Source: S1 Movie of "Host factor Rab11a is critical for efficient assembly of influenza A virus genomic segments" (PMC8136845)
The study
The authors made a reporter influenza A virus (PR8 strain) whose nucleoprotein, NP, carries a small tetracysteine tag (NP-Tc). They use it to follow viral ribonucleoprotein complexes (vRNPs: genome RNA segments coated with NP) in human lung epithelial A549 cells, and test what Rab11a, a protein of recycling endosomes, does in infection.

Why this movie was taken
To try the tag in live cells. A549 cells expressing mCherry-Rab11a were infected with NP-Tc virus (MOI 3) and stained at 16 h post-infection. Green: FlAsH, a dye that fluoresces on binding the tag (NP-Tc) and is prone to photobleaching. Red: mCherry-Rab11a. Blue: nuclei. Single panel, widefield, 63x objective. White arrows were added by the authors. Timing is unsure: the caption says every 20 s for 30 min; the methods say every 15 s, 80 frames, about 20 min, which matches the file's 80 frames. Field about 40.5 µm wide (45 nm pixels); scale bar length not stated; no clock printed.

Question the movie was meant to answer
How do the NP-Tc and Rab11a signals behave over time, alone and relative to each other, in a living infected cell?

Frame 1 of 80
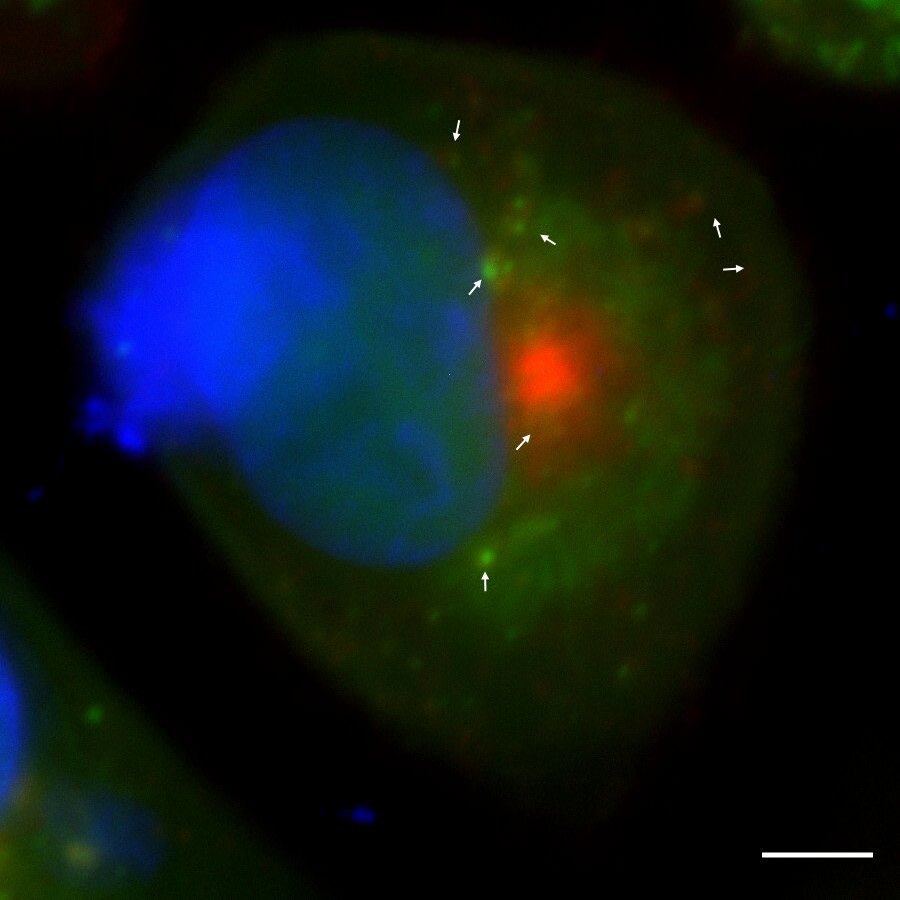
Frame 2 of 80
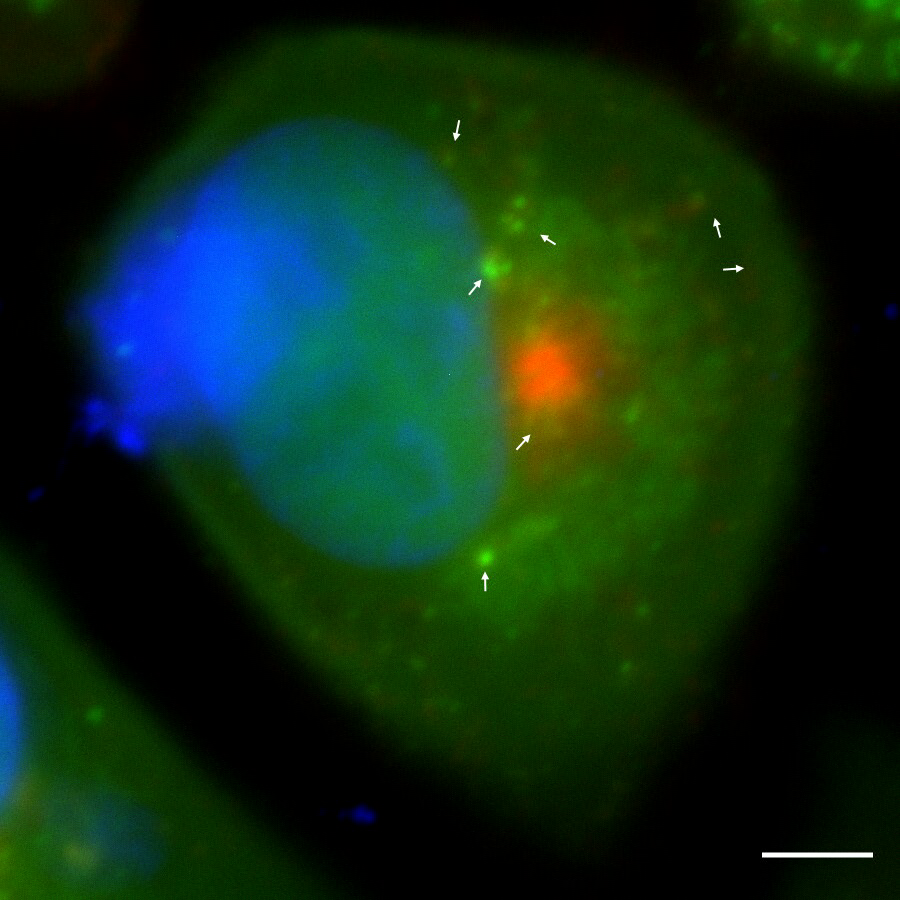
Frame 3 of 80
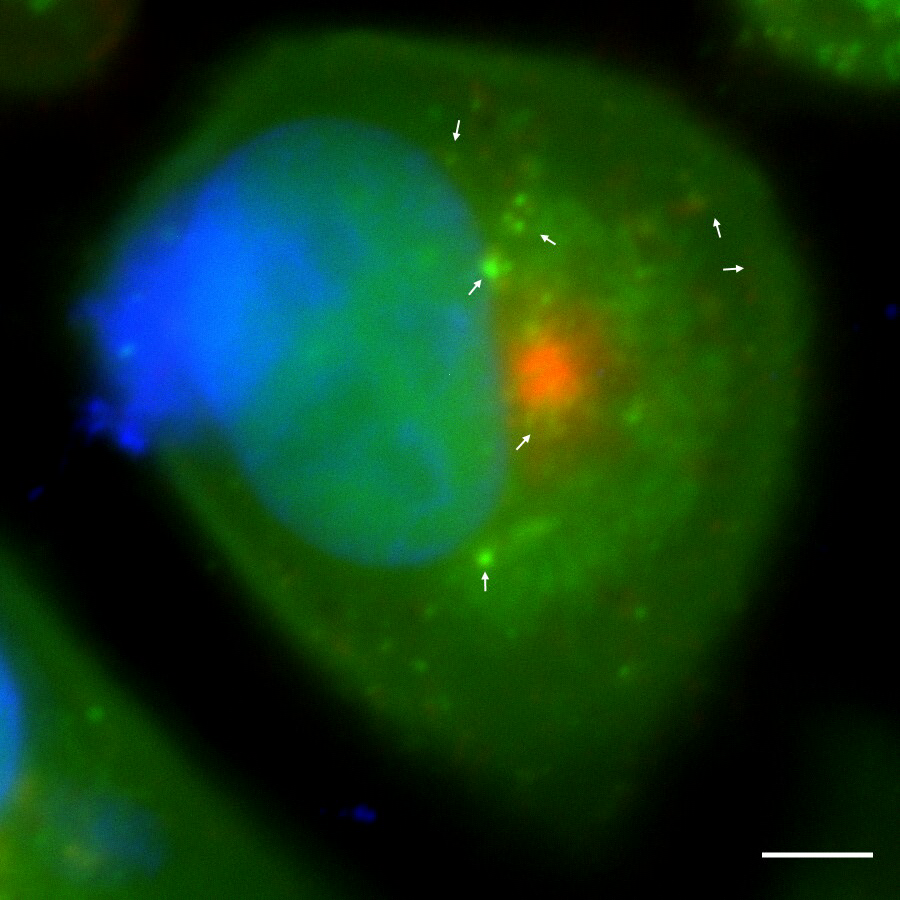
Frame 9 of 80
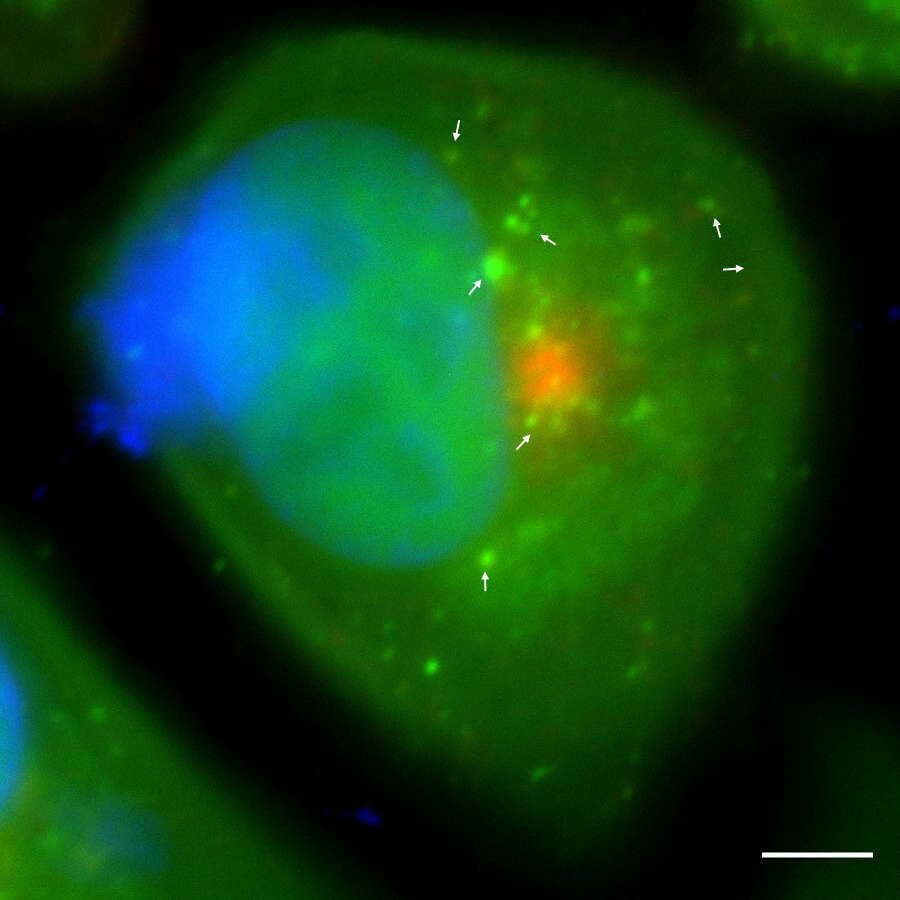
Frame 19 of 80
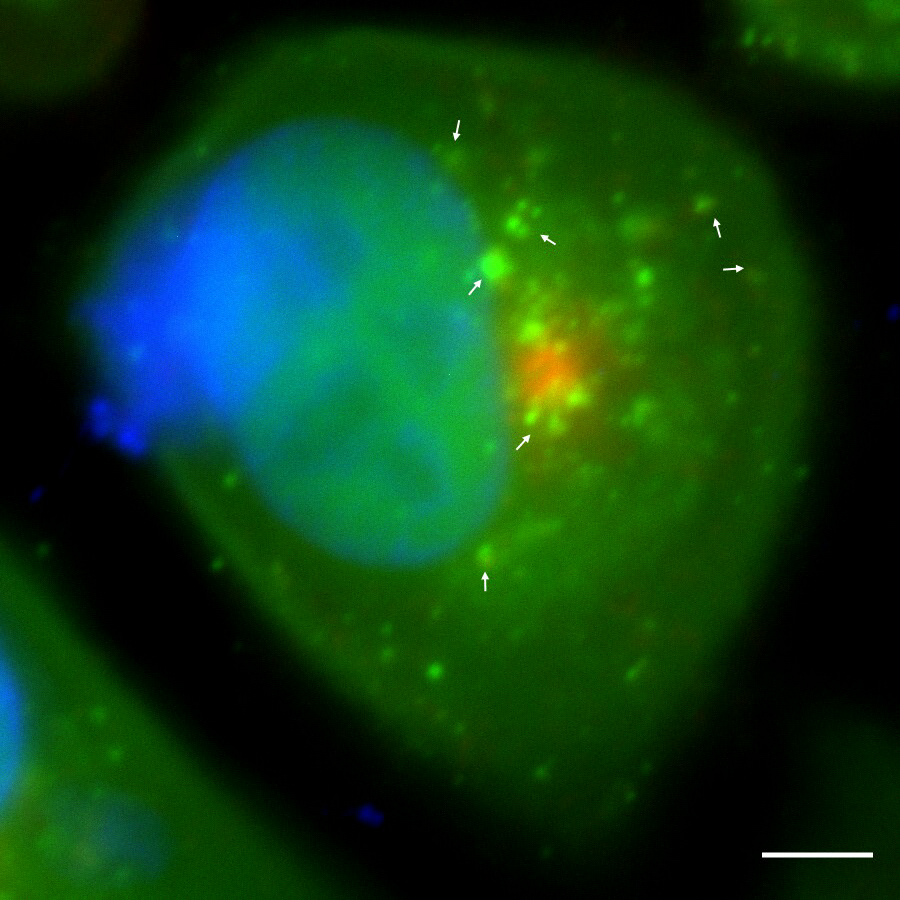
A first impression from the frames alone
NP foci emerge only after imaging starts, in a second phase after the diffuse NP-Tc rise. The cell is already at 16 h, yet isolated foci and the hub ring become distinct only in the first minutes of recording. Diffuse signal jumps between frames 1 and 2 and plateaus by frame 7, while foci keep gaining to about frame 19. Coincidence with a natural assembly event is unlikely. Light may brighten FlAsH, improve its labelling in dense NP, or itself trigger NP clustering. The differing time courses mean a single gain change is not enough. This affects how any gathering of NP at the hub should be read.

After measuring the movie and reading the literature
Viral clusters grew soon after filming began
In one of three flu-infected cells in view, the overall green viral-protein signal doubled in the first 90 seconds of filming and then viral protein and its carrier protein Rab11a became more concentrated in the same spots over about five minutes; whether the lamp, the staining washes or chance timing set this off was not tested.

What could not be tested comes first. There is one movie, no unilluminated cell, no change of light dose and no depth stack, so the trigger is unknown.

The diffuse NP-Tc signal rose in 3 of 3 cells, about 2.2-fold in the main cell with a time constant of 1.5 frames, while red and blue stayed flat. Growth of foci by frame 19 was clear in 1 of 3 cells. There, fine green contrast over the diffuse level about doubled from frame 3 to 21 at the hub and in the lower cytoplasm, and 79 of 105 foci had gained over 1.6-fold in 16 frames, against at most 37 of 124 later. The first reader is therefore right about two phases in this cell, but wrong that all cells share the second and that foci are absent at the start. Normalised contrast also falls over the first three frames before rising, so part of the 'emergence' is recovery of contrast first diluted by the diffuse rise.

A single gain change is excluded: one neighbour's foci kept constant contrast while its diffuse signal doubled. The diffuse rise is best read as a dye effect, by inference.

For the foci, Rab11a is an independent channel. With positions held fixed and no tracking, Rab11a contrast rose at 79 of 87 late foci (0.060±0.006). The reversed test gave 0.010±0.009 and later windows 0.007-0.019. Bleed-through and off-target rise are excluded. So NP and Rab11a probably concentrated together in this cell. Against this: correlation outside the hub did not rise, hub share first fell (0.889 to 0.813) before recovering, paired gains also occur in most later windows, the neighbours have too few foci to repeat the test, and a single plane cannot exclude arrival from other depths.

The source paper draws the hub accumulation in S3 Fig from 1:15, after most of the brightening, so that part is already in print. Flu inclusions are known to fuse, dissolve and recover over minutes, and imaging conditions are known to shift RNA-protein granules in worms. Fixed, unfilmed 16 h cells carry many FlAsH puncta, so light is not needed for puncta in general. Ordinary fusion, recovery from the dithiol washes and light all remain possible, in that order. What is left is a modest caution: hub accumulation early in this recording should not be read as natural without an unfilmed control, filming with red alone first, or a longer wait after washing.

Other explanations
1. Ordinary Rab11a-dependent fusion and perinuclear gathering already under way: about 0.35. For: such events are documented, cells are out of step, and paired green-red gains also occur later. Against: net growth is concentrated at the start (79/105 against at most 37/124).
2. Recovery from staining: about 0.25. For: labelling includes two 7-min dithiol washes and medium changes (fixed-cell protocol, assumed similar live); IAV inclusions dissolve within about 2 min of hypotonic shock and recover after hexanediol washout. Against: delay to imaging unknown; neighbours treated alike did not respond alike. Untested.
3. Light-triggered clustering: about 0.12. For: follows the first recorded exposures. Against: same light, unequal cells; fixed, unfilmed 16 h cells have many FlAsH puncta (S1 and S2 Figs), so light is not needed for puncta in general. Untested.
4. Dye brightening or late labelling of dense NP without movement: about 0.15. For: foci lag the diffuse rise. Against: does not predict the Rab11a gain at fixed positions.
5. Depth or focus change: about 0.12. For: single plane, red contrast up about 10%. Against: blue sharpness flat; off-target red does not rise.
6. Single gain, exposure or lamp ramp: under 0.03, excluded by unequal courses.

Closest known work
Nearest, opened: PMC8136845 (source). Same cell and same hub accumulation in S3 Fig; left as new are the omitted first frames, the separate courses of diffuse and focal signal, the measured Rab11a gain at the same foci, and the neighbours not sharing it.
PMC6456594 (opened, passages): live IAV inclusions fuse, split, dissolve in about 2 min and recover after hexanediol washout; same reorganisation, no effect at imaging onset, no FlAsH.
PMC10695400 (opened, passages): Rab11a endosomes and inclusions fuse, split and leave microtubules; no onset effect in those passages.
PMC10154025 (opened, passages): temperature, concentration and valency alter inclusions; light not tested in those passages.
PMC9434235 (opened, passages): imaging conditions cause condensation or decondensation of RNA-binding proteins in worms; same kind of warning, but from mounting for 60-90 min and anaesthetic.
Abstract only: PMC6946661 (Rab11A/vRNA light-sheet), PMC5715299 and PMC7354568 (FlAsH-tagged IAV proteins). Searches 16, 22 and 28 found no light-driven FlAsH brightening, in titles and abstracts only.

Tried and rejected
Single gain or exposure ramp: rejected. Saturation: negligible. Focus jump: blue sharpness flat; depth movement stays open. Bleed-through: rejected. Selection and turnover bias: tested with later, reversed and tracking-free windows. Fixed-threshold spot counts: dropped, they follow brightness. Forward tracks from f1: failed. Global green-red correlation: flat outside the hub by f19 (0.432 to 0.425), up in the hub (0.159 to 0.236) and lower cytoplasm (0.265 to 0.348), so no wholesale new co-localisation is claimed. Neighbour Rab11a test: 3 and 5 foci, no rise shown, too few to decide.

